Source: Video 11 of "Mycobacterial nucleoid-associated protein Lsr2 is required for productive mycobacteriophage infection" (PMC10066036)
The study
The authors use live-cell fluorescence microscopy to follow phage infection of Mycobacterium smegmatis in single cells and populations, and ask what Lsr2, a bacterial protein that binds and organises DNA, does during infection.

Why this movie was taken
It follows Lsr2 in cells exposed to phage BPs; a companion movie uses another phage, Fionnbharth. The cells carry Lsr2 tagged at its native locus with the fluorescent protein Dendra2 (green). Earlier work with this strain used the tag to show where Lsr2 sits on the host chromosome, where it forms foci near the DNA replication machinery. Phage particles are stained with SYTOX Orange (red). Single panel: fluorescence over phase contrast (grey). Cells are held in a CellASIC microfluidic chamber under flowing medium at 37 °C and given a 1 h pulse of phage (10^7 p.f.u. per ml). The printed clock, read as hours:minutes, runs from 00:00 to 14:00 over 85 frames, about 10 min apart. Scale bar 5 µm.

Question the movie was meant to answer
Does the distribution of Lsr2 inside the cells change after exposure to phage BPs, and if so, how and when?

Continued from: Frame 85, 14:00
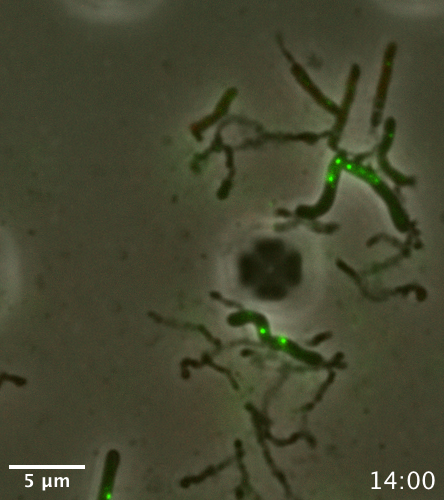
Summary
Lsr2 binds the *M. smegmatis* chromosome, so Lsr2-Dendra2 shows how that DNA-bound protein is arranged as the cell grows and then as BPs takes over. Until about 05:00 the cells grew, separated by hinging or snapping at septa, and duplicated and separated their Lsr2 foci on individual schedules, as expected for chromosome replication and segregation. Stained BPs appeared on exposed surfaces at 05:10 and was mostly gone by 06:10. For the next 90 minutes most cells kept compact foci, some of which grew brighter, while a few exposed cells became hazy with SYTOX Orange and lost Lsr2 signal.

Lysis began at 07:40, about 2.5 hours after phage arrival, and peaked around 08:10 to 09:00, by when a third of the labelled cell area had gone. Survivors regrew slightly until about 10:20; lysis then accelerated again from about 11:00, probably because released phage infected survivors. Cells collapsed within one 10-minute interval, and Lsr2 leaked from the ghosts soon after. By 14:00 most normal-looking cells had lysed, and the hazy cells remained unburst.

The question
Mostly no: after exposure to BPs, Lsr2 stays in compact, host-like foci. Foci per cell area are as frequent from 06:30 to 11:00 as before phage, and most cells lyse with one or two still present. The companion Fionnbharth movie shows the alternative: within about two hours of phage arrival compact foci become about five times rarer, replaced by broad patches. Here Lsr2 probably remains on the host chromosome near its replication machinery, where it lies in uninfected cells (PMC7858621).

There are smaller changes. From about 06:30 some cells that later lyse hold a larger, brighter focus in a dark body, the signal nearly doubling over two hours in the kinked rod and the rightmost chain. From about 12:40, foci in the central and curved pairs draw together near their junctions. Condensation or displacement of the host nucleoid could cause both. No marker shows replisomes, host DNA or phage DNA, infection time per cell is unknown, and the only uninfected control is the early frames.

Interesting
First, at least three cells filled with SYTOX Orange haze, lost most Lsr2 foci and stopped obvious growth, yet never burst. They may be damaged by heavy adsorption, or abortively infected. I am confident of the fate, not the cause; a viability dye, a phage-DNA reporter and varied phage dose would separate these.

Second, single foci brighten before lysis, and foci converge in late sister pairs. The host nucleoid may condense or be pushed aside by replicating phage, with Lsr2 still bound, or more Lsr2 may load at stalled host replisomes. I am confident of the brightening in individually tracked cells, less so of the pairs, of which there are two. HupB, replisome and BPs DNA markers could test it.

Third, the second lysis wave follows the first peak by about 2.5 hours, and many of its victims were sheltered from the initial phage. Local spread of progeny is likely, though slow first-round infection could contribute. Faster flow or phage-neutralising antiserum after the first bursts should suppress a true second round.

